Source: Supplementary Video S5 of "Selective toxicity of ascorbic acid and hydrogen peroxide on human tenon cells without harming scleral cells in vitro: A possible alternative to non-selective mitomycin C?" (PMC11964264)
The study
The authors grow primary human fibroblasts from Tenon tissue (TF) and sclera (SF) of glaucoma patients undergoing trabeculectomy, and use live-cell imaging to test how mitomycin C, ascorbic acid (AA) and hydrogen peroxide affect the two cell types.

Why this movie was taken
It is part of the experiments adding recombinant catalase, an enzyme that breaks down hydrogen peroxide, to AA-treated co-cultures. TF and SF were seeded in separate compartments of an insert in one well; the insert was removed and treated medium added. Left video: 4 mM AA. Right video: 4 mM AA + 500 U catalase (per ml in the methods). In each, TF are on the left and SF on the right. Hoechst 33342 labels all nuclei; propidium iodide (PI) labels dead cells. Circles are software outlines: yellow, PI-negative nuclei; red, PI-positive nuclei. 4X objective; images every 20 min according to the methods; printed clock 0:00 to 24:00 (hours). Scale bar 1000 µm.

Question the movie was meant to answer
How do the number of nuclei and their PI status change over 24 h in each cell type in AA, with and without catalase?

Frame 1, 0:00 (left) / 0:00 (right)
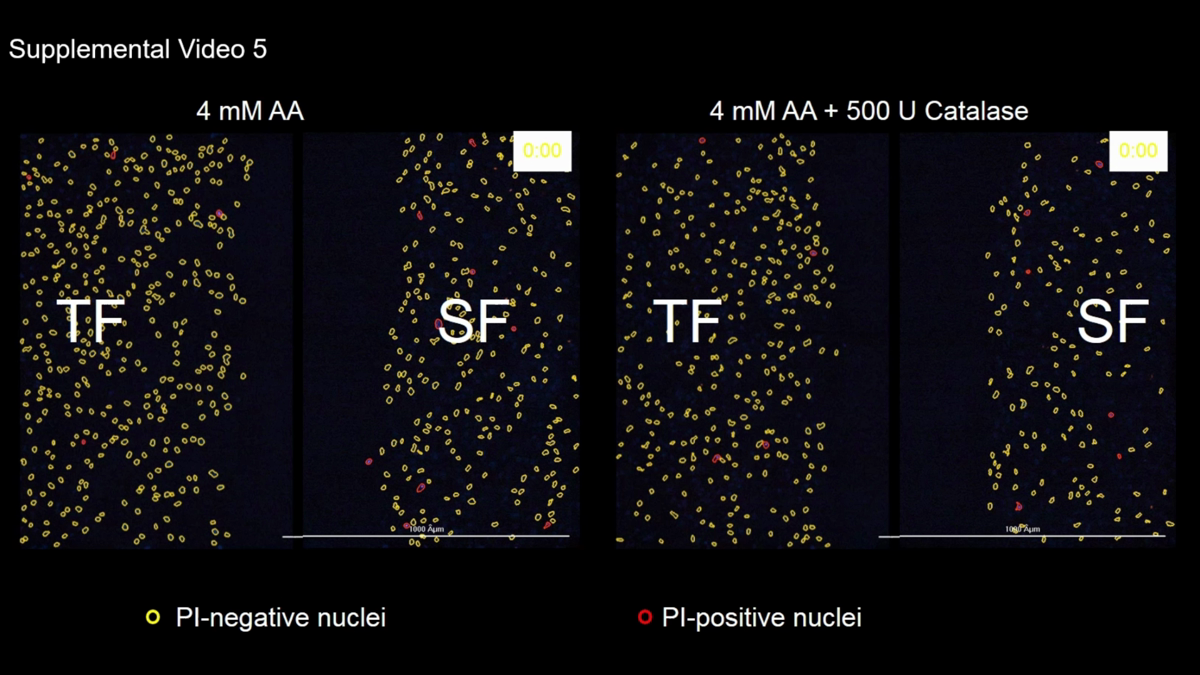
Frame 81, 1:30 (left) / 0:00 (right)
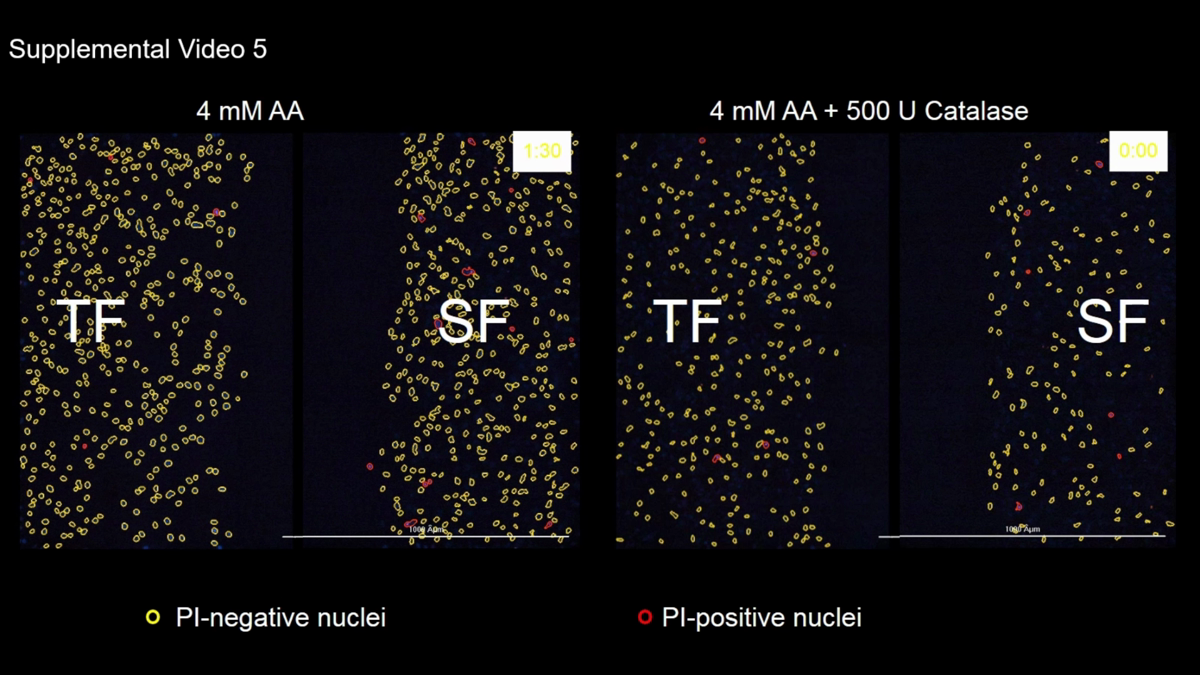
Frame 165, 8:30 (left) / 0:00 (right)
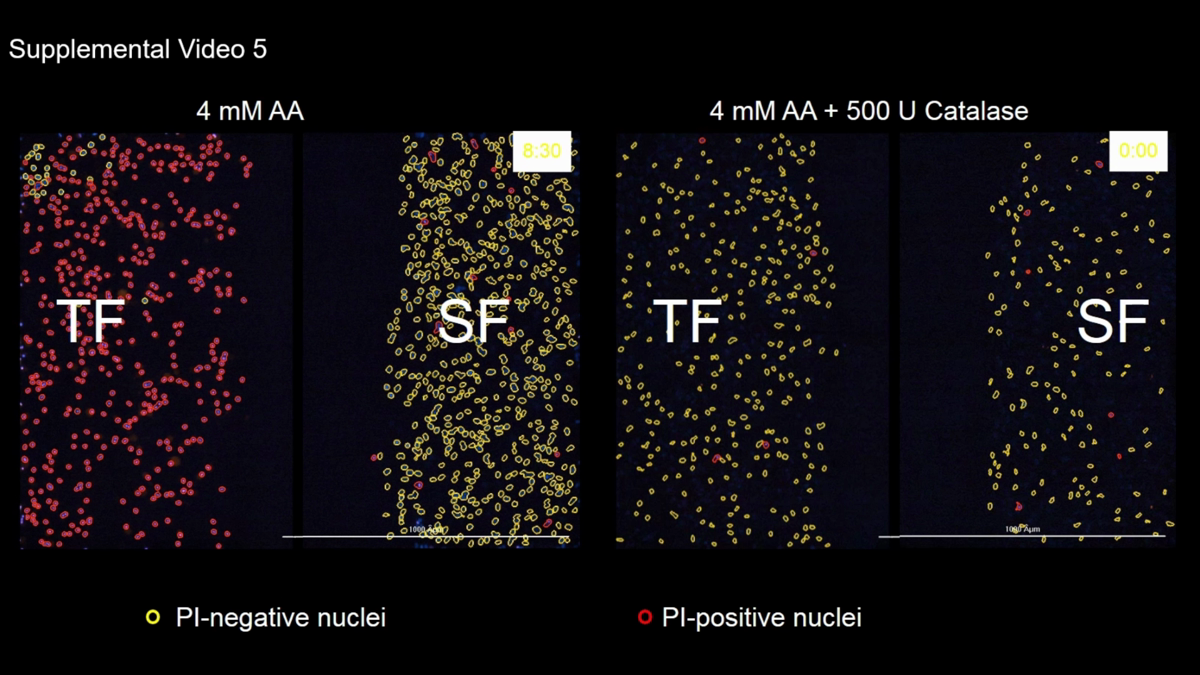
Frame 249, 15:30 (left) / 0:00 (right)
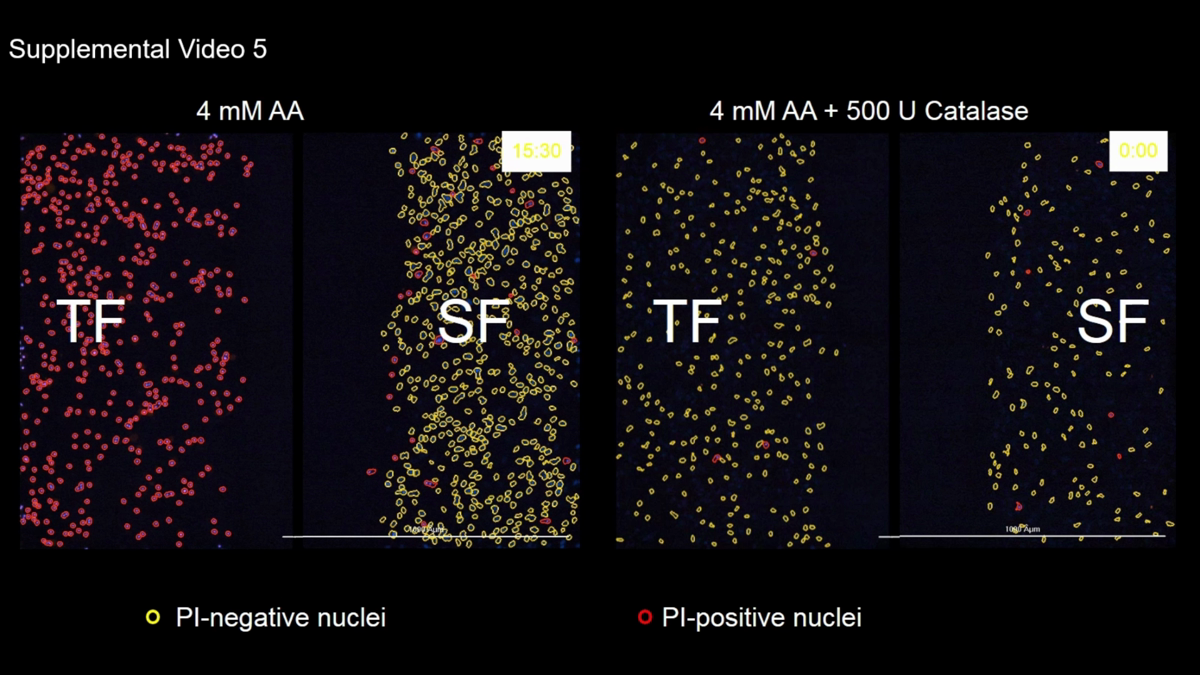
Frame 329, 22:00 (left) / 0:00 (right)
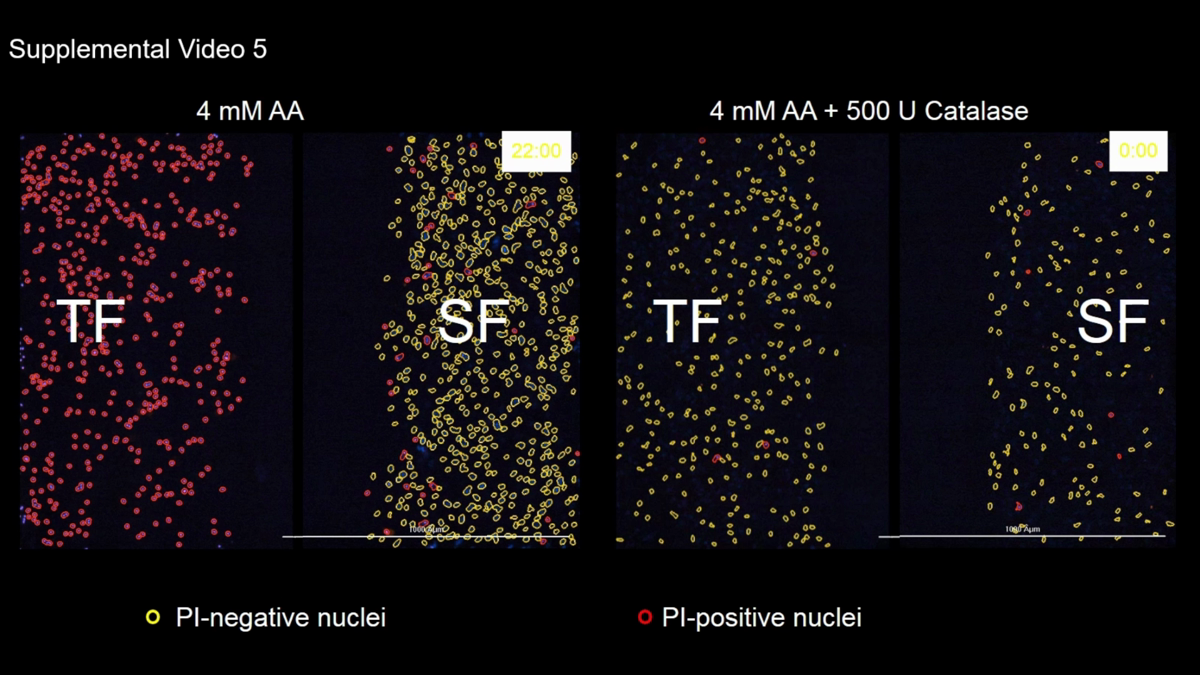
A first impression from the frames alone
TF death sweeps across the sheet in spatial order rather than striking at random. Seen: PI enters a few TF by 2:30, then many along the gap and lower sheet by 3:30. It leaves a shrinking PI-negative patch in the far upper corner at 5:30, 7:00 and 8:30, and essentially none by 12:00. Against the scale bar, the boundary crosses very roughly 1 mm in about 5 h. The notes found that position predicts death time better than local crowding, and that TF given peroxide directly die without this order. Established: ferroptosis can cross human cell sheets as a wave (PMC11639682), and dense cells share peroxide clearance. Inference: ascorbate-derived peroxide may form a gradient set by shared removal, or dying TF may pass death to neighbours. The earliest TF margin faces the scleral fibroblasts (SF), so a factor or altered chemistry from the SF side is also possible.

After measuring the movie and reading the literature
Tenon cells died in spatial order under ascorbate
In one vitamin C-treated dish, 308 traced eye-capsule (Tenon) fibroblasts died in a clear spatial order with the most crowded corner last; a second dish showed a weaker, statistically uncertain version of this, and one peroxide dish showed almost none, so crowding is a plausible but unproven cause.

First, what is missing: peroxide was never measured, density never varied, and there is one well per condition. The cause is therefore inferred.

The order itself is seen. In the 4 mM ascorbate well, tracing propidium iodide back from dead nuclei gave onset times for 308 Tenon fibroblasts (TF). Half died between 3.5 and 4.5 h, while 11 nuclei in the far upper corner had a median of 8.5 h. Onset fell toward the gap (rho -0.50) and down the sheet (-0.46), and neighbours died at similar times. Background is flat; Hoechst brightening, detectable in 138 of 308 nuclei, came earlier in the same order. With catalase 4-6 of 465-490 TF were red.

'Sweep' is only half right. By 3 h, 44-67% were dead along the whole gap side, with live and dead cells mixed. Only the last half millimetre looks like a retreating boundary, and it slows, unlike the constant-speed ferroptotic waves of PMC11639682. The average speed is similar, however, and some neighbour correlation survives smoothing, so local propagation is not excluded.

Crowding is the leading candidate. Over 50 um it predicts poorly, but over 200-400 um it does as well as both position axes together. It does not clearly beat them: given position, density keeps a correlation of only 0.08-0.24, and the shift test is passed only narrowly (p 0.026, its floor). In the 6 mM ascorbate well (n = 295) the crowded patch lies elsewhere, toward the gap, and again dies late. There density holds given position (0.31-0.33), but the shift test is not significant (p 0.05-0.13). In one peroxide well (n = 412) and two mitomycin wells (n = 227, 231) order is weak or absent. The peroxide sheet is denser and its survivors were not counted, so that contrast is limited.

The best reading is shared defence: ascorbate makes peroxide continuously, crowded cells lower it together, and sparse or edge cells receive more. Density-dependent resistance, well geometry and local death spread remain open; a factor from the scleral cells is disfavoured.

The paper plots only dead fraction over time, and I found no mention of order, density or waves. The principle is known: bacterial neighbours scavenge peroxide and protect those behind them (PMC10935545). What is left as new is a death-order map in ascorbate-treated human fibroblasts, a new case of a known kind.

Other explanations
1. Death-to-death propagation (ferroptotic or ROS trigger wave), about 15%. For: quadratic-surface residuals still correlate about 0.2 to 100 um in S5; mean speed 0.26 mm/h, about 4 um/min, is near the published 5.5 um/min. Against: near-simultaneous onset over >1 mm, intermixed broad front, slowing retreat. Short-range correlation is not specific to AA: S2 brief-mitomycin TF show 0.26 and S6 0.12 at <=50 um. Ferroptosis untested; local amplification not excluded.
2. Density changes cell resistance itself (contact/YAP type), about 15%. Fits the AA order; against it, no density effect in the one peroxide well and poor fit at contact scale.
3. Well geometry, uneven mixing or meniscus, about 10%. Not excludable with one well; the different S4 orientation counts against a fixed field.
4. Factor or altered chemistry from the SF side, about 7%. For: early S5 margin faces SF. Against: bottom of the sheet equally early; S4's late patch lies toward the SF side; gap distance adds about nothing once density is included.
5. Staining, illumination or segmentation artefact, about 3%: flat background, Hoechst brightening leads PI in the same order (138 of 308), S4 phase rounding agrees by eye.
Regional cell-state or clonal differences are untested and included in 2.

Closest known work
Nearest opened: PMC10935545 (passages). E. coli neighbours scavenge H2O2, create gradients and protect interior cells; it states that higher density of scavenging cells raises survival. Same principle; differs in organism, micrometre scale and supplied H2O2.
PMC11639682 (opened, passages): ferroptotic trigger waves over >=5 mm at about 5.5 um/min, halted by ROS scavengers. Same: ordered ROS-dependent death in human cells. Differs: here no constant-speed front, no ferroptosis test.
Abstracts only, not opened: PMC8717939 and PMC12373837 (density/Hippo-YAP and ferroptosis resistance, neighbour shielding); PMC10743151, PMC5320382, PMC12478372 (ascorbate killing through H2O2).
Left as new: a per-nucleus map of death order in an ascorbate-treated human fibroblast sheet, late in the crowded patch. None of the seven searches returned such a map; they cover only openly licensed titles and abstracts.

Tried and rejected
- 'Position beats crowding': true against 50-100 um density, not against 200-400 um density, which ties with position. Neither clearly wins in S5.
- Constant-speed wave from the gap: distance-time is flat, then slows.
- Gap/SF distance as the cause: about zero given 300 um density in S5 and S4; at 100 um density it remains (-0.33 and -0.20).
- S6 as an oppositely oriented sweep (my impression from stills): only a trace, rho with y 0.13-0.14 (p 0.004-0.008), plane 2%.
- Generic order in any dying sheet: mitomycin TF density rho -0.23 to +0.14, plane rank R2 <=0.024, though short-range correlation up to 0.26 exists.
- Median Hoechst colour by onset group: uninformative.
- S3: viewed only, no PI; rounding looked roughly synchronous by eye.

